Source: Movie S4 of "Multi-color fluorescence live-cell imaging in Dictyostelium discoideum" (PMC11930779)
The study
The authors test newer fluorescent proteins and a far-red HaloTag dye in the social amoeba Dictyostelium discoideum, alone and as protein tags, for imaging several markers at once in single cells and in the multicellular stages.

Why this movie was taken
It applies four-colour confocal time-lapse imaging to cells in the slug, the multicellular stage; a companion movie shows vegetative cells. (The caption title says slug cells, but its text says vegetative cells, probably carried over from the companion movie.) Five panels, left to right: merge; PHAkt-mTurquoise2 (cyan, reports PIP3); CRIBPakB-Achilles (yellow, reports Rac-GTP); mCherry-RBDhRaf1 (magenta, reports Ras-GTP); Halo-Lifeact (red, reports F-actin, seen with a near-infrared HaloTag ligand). No treatment is described. Frames are 10 s apart; the printed clock (min:s) runs from 00:00 to 02:00. Scale bar 10 µm. The slug's direction of travel is not stated for this movie.

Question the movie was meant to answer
Can the four markers be followed together in slug cells, and where in the cells does each signal lie over time?

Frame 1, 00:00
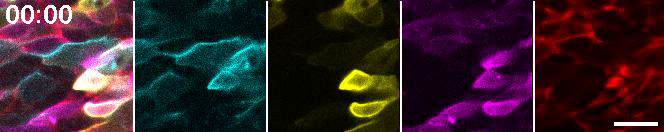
Cells in a Dictyostelium slug crawl in close contact. From other work, the adhesion pair TgrB1/TgrC1 helps cells follow one another [PMC7213982], whereas reports disagree on whether cAMP waves still guide them at this stage [PMC6345914, PMC6478855]. Each cell's motor is a front-building circuit: Ras-GTP activates PI3-kinase, PIP3 accumulates in the membrane, and Rac-GTP drives branched actin assembly that pushes the front, with feedback from PIP3 to Ras [PMC6432713]. The reporters bind these active molecules, so a sensor moving from cytosol to membrane marks local activity. The movie asks whether all four steps can be followed together inside this tissue.

Here the cells are packed, elongated and largely aligned. Expression is mosaic: a wedge-shaped cell and its neighbour below carry strong CRIB and RBD signal, while others barely show them, so only distribution within a cell is informative. PHAkt lines the wedge's pointed end and a long cell above it, suggesting PIP3 there, but is barely detectable in the lower neighbour. CRIB rims the two bright cells, consistent with cortical Rac-GTP. RBD is mostly cytosolic, about a third brighter in the wedge's pointed end than in its body, with a small bright patch in another lower cell. Lifeact traces cell borders and already forms bright foci in the wedge's pointed end. A single frame cannot show which ends are advancing.

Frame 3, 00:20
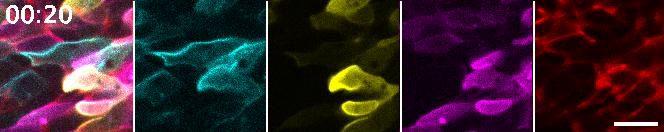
The cells are advancing as a cohort toward the wedge cell's pointed end, which identifies that end as its front. The wedge and the long PHAkt-lined cell each gain about 2.5 µm in 20 s (7-8 µm/min), the lower neighbour a little under 2 µm, and the upper CRIB-positive cells about as much as the neighbour or less. Every cell that can be followed moves the same way, so whole-slug translation or drift may contribute, but the differing speeds mean that neighbours also slide past one another.

The wedge also changes shape: its sharp tip broadens into a blunt front with a hollowed underside. PHAkt and CRIB stay enriched along this leading margin, and Lifeact stays about as strong just behind it as at the start, consistent with PIP3 and Rac-GTP sustaining actin assembly at the front, although the actin could partly belong to a touching neighbour. The long cell's PHAkt-rich membrane reaches into a thin leading tip, with faint CRIB there, so it probably squeezes between neighbours.

RBD is modestly higher across the wedge's front but forms no membrane crescent. Its patch in the other lower cell travels with that cell, well behind the leading end, so it may be an internal structure rather than Ras activity driving the front.

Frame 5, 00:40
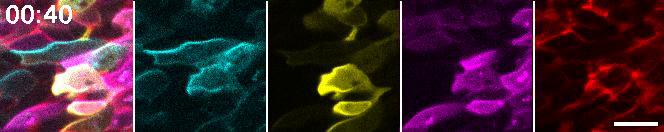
The wedge cell keeps crawling at about 7 µm/min, coupling front extension to a narrowing rear. Its front advances another 2.5 µm and becomes stepped, while the broad rear draws into a thin tail, as if contracting; myosin II usually powers this, but it is not labelled here. CRIB stays concentrated at the leading end and hollowed underside, where PHAkt also marks the membrane. Lifeact now rings the cell body and is strongest toward the front, so Rac-GTP and PIP3 probably keep renewing actin there.

A CRIB-positive stalk, only a faint spot at first, now touches a dimmer, CRIB-rimmed upper cell and reaches sideways toward the long cell. A smaller CRIB patch brightens beneath the wedge. Both may be Rac-active protrusions probing between neighbours, or cell parts entering the focal plane.

The long cell keeps PHAkt along its upper flank as well as its tip, so PIP3 is not confined to the front. The other lower cell's RBD patch keeps pace with its cell and dims only slightly, as expected of a carried internal structure moving a little out of focus.

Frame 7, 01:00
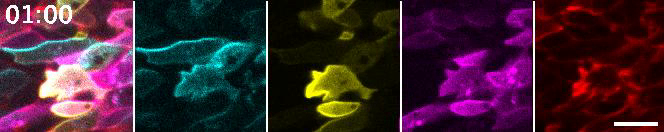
The wedge cell now advances through several protrusions at once. Its front splits into a large lower lobe and a small upper knob, while the projection under its body thickens. CRIB fills both front lobes, and Lifeact condenses there into bright foci as the ring around the body weakens, so Rac-GTP and actin assembly are probably concentrating where the cell pushes between neighbours. PIP3 does not follow everywhere: PHAkt stays strong on the knob but weakens on the lower lobe, where the front is now hardly brighter than the body. Because the body keeps its PHAkt and the lobe its CRIB, bleaching or thinning is an unlikely cause. The PHAkt and CRIB lines along the underside also fade.

The tail keeps pace with the front (about 3 µm in 20 s, 8-9 µm/min), so the whole cell translocates. The lower neighbour advances even faster at its front, nearly 4 µm, and lengthens slightly; a small void excluding CRIB and RBD at its rear is probably a vacuole.

The CRIB stalk is now an isolated, ring-like patch, more likely a protrusion crossing the focal plane than a severed fragment. RBD still forms no front crescent; a new RBD spot appears at the base of the wedge's projection, and the other lower cell's patch brightens again.

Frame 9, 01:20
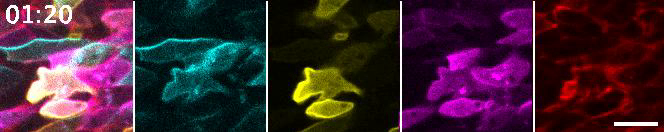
The wedge cell now commits mainly to its lower lobe, which extends nearly 3 µm in 20 s (8-9 µm/min) while the upper knob gains under 2 µm and the underside projection lags, so a cleft lengthens between lobe and projection. CRIB sharpens into a band along the lobe's front and lower margin, with Lifeact brightest inside the lobe, yet PHAkt there keeps fading. The knob does the opposite: it holds PHAkt and most of its CRIB while its Lifeact drops by more than a third. PIP3 level and actin density are therefore separating within one front. The tail thins and draws in at a similar pace, consistent with continued rear retraction.

PHAkt now joins the RBD spot at the projection's base. The spot lies inside the cell without CRIB or dense Lifeact, so it is probably a vesicle, perhaps a macropinosome, carrying Ras-GTP and PIP3; autofluorescent contents are possible.

The lower neighbour advances and lengthens about 1 µm. Its rear void enlarges at 01:10 and then shrinks, perhaps a contractile vacuole emptying or leaving focus. The isolated CRIB patch travels with the cohort and keeps its ring outline, supporting a protrusion seen in cross-section.

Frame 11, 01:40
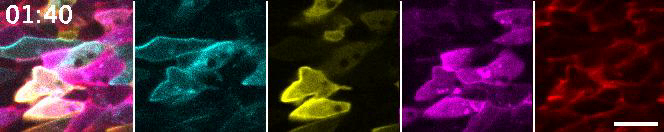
The lower neighbour now makes the largest advance, stretching as its front outruns its rear. Its CRIB-rimmed leading tip gains nearly 4 µm in 20 s, spread over both halves of the interval, while the rear moves less than 1 µm, so the cell lengthens from about 11 to 14 µm. Front extension and rear retraction are thus only loosely coupled over tens of seconds. PHAkt is barely detectable in this cell, probably because it carries little reporter, so its PIP3 cannot be judged.

The wedge cell keeps pushing its lower lobe at about 8 µm/min and drawing its tail into a thread. CRIB still bands the lobe's front, while Lifeact's broad foci hold until 01:30 and then shrink toward that margin. PHAkt in the lobe is now no brighter than in the cell body, so this front keeps advancing with little PIP3 enrichment. The internal spot carrying both RBD and PHAkt persists undimmed and shifts forward more slowly than the front, as a vesicle in the cell body would.

The neighbour's rear void returns about three times larger, and two voids clear in the PHAkt-rich cell; filling contractile vacuoles or focus changes could explain both. The ring-like CRIB patch broadens and fills in, probably as more of that cell or protrusion enters the plane.

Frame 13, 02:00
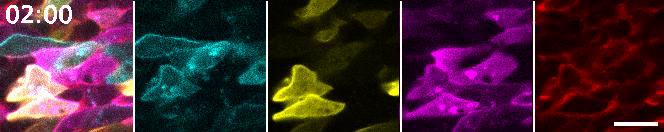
The two bright cells now change length in opposite directions: the lower neighbour keeps stretching while the wedge cell shortens. The neighbour's CRIB-rimmed tip gains almost 4 µm in 20 s (about 11 µm/min) against little over 1 µm at its rear, lengthening it to about 16 µm and bringing it level with the wedge's front. Lifeact outlines its cortex, including the upper leading flank. The wedge's front slows to 5-6 µm/min as its thread-like tail retracts about 4 µm into a blunt rear, probably by contraction after weakened adhesion. Lifeact in its lobe keeps falling. The neighbour's flank closes much of the cleft, so contact might also be restraining the lobe. A small CRIB-positive bud forms between lobe and knob, suggesting a new Rac-active site.

CRIB still bands both leading margins, but PHAkt does not match it: the wedge keeps a thin outline, strongest around the knob, and the neighbour shows almost none. Several PHAkt spots now stand out inside the wedge near the projection's base, some sharing RBD and at least one without it, as expected of a mixed set of vesicles. RBD remains mostly cytosolic, with more internal spots in the neighbour, so membrane Ras-GTP stays unresolved. The neighbour's rear void nearly vanishes at 01:50 and regrows by 02:00, which fits a contractile vacuole cycle, though focus could mimic it.

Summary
From other work, Ras-GTP activates PI3-kinase to make PIP3, and Rac-GTP drives the actin assembly that pushes the front, with feedback among these steps. Here, aligned slug cells all travel one way at roughly 4-8 µm/min; whole-slug movement could contribute, but the differing speeds show neighbours sliding past one another. At 00:00 the wedge cell has a pointed tip rich in PHAkt, CRIB and Lifeact; by 00:40 it has a broad, stepped front and a narrowing rear. By 01:00 it extends several protrusions, and from 01:20 it favours the lower lobe. Between 01:20 and 02:00 the lower neighbour stretches from about 11 to 16 µm as its front outruns its rear, while after 01:40 the wedge slows and retracts its thread-like tail. CRIB stays along both leading margins throughout. PHAkt fades from the wedge's advancing lobe from about 01:00, and Lifeact there stays dense until 01:30. Rac-GTP is therefore the steadiest marker of these fronts. The cells keep direction while each one extends and shortens on its own schedule.

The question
Partly. The wedge cell shows all four markers for two minutes, so they can be followed together in a slug cell, but mosaic expression leaves few such cells; the lower neighbour, for example, shows almost no PHAkt. CRIB lies in the cytosol and along leading margins. PHAkt marks the wedge's front until about 00:50, then mainly its knob and internal spots; it also lines the long cell's tip and flank until their brightest stretch leaves the field. Lifeact follows cell borders, with foci in the wedge's front from 00:00 to 01:30. RBD stays largely cytosolic, at most about a third brighter across the wedge's front, with internal spots, some shared with PHAkt from 01:20. In the companion movie of a vegetative cell, the same RBD reporter lines front cups together with PHAkt, so the sensor can show membrane Ras-GTP, but this movie does not locate it. Touching membranes blur which cell owns a signal, especially Lifeact. Ten-second sampling is also too slow to order Ras-GTP and PIP3, which elsewhere follow each other within seconds [PMC6432713], and there is no volume marker.

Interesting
First, the two neighbours stretch and shorten out of step (01:20-02:00). Front extension and rear release may be only loosely coupled, perhaps because adhesion holds the rear. I am fairly sure of the shape change, not the cause. Labelled myosin II, three-dimensional imaging and adhesion mutants could test it.

Second, PIP3 and actin part ways within one front (01:00-01:40). The lower lobe loses its PHAkt enrichment yet keeps CRIB, dense Lifeact until 01:30 and a speed of 8 µm/min, whereas the knob keeps PHAkt and loses Lifeact. PIP3 might therefore not set protrusion strength here, in line with reports that Dictyostelium cells can migrate without PI3-kinase activity [PMC2518103]. Yet PHAkt was reported to stay continuously at leading edges in slugs [PMC6345914], so this could be one cell's fluctuation. I am fairly confident of the change in signal, since the body's PHAkt and the lobe's CRIB hold steady, and unsure of its meaning. More cells, volumetric imaging and PI3-kinase inhibition would test it.

Third, PHAkt lines the long cell's upper flank as well as its tip (00:00-01:00). Cell contact might sustain PIP3 away from the front; contact or tonic cAMP has been proposed to maintain PIP3 polarity in slugs [PMC6345914]. I am confident of the enrichment and unsure of contact's role, since folded or edge-on membrane could contribute. A general membrane marker, PI3-kinase inhibition and TgrB1/TgrC1 mutants would test it.

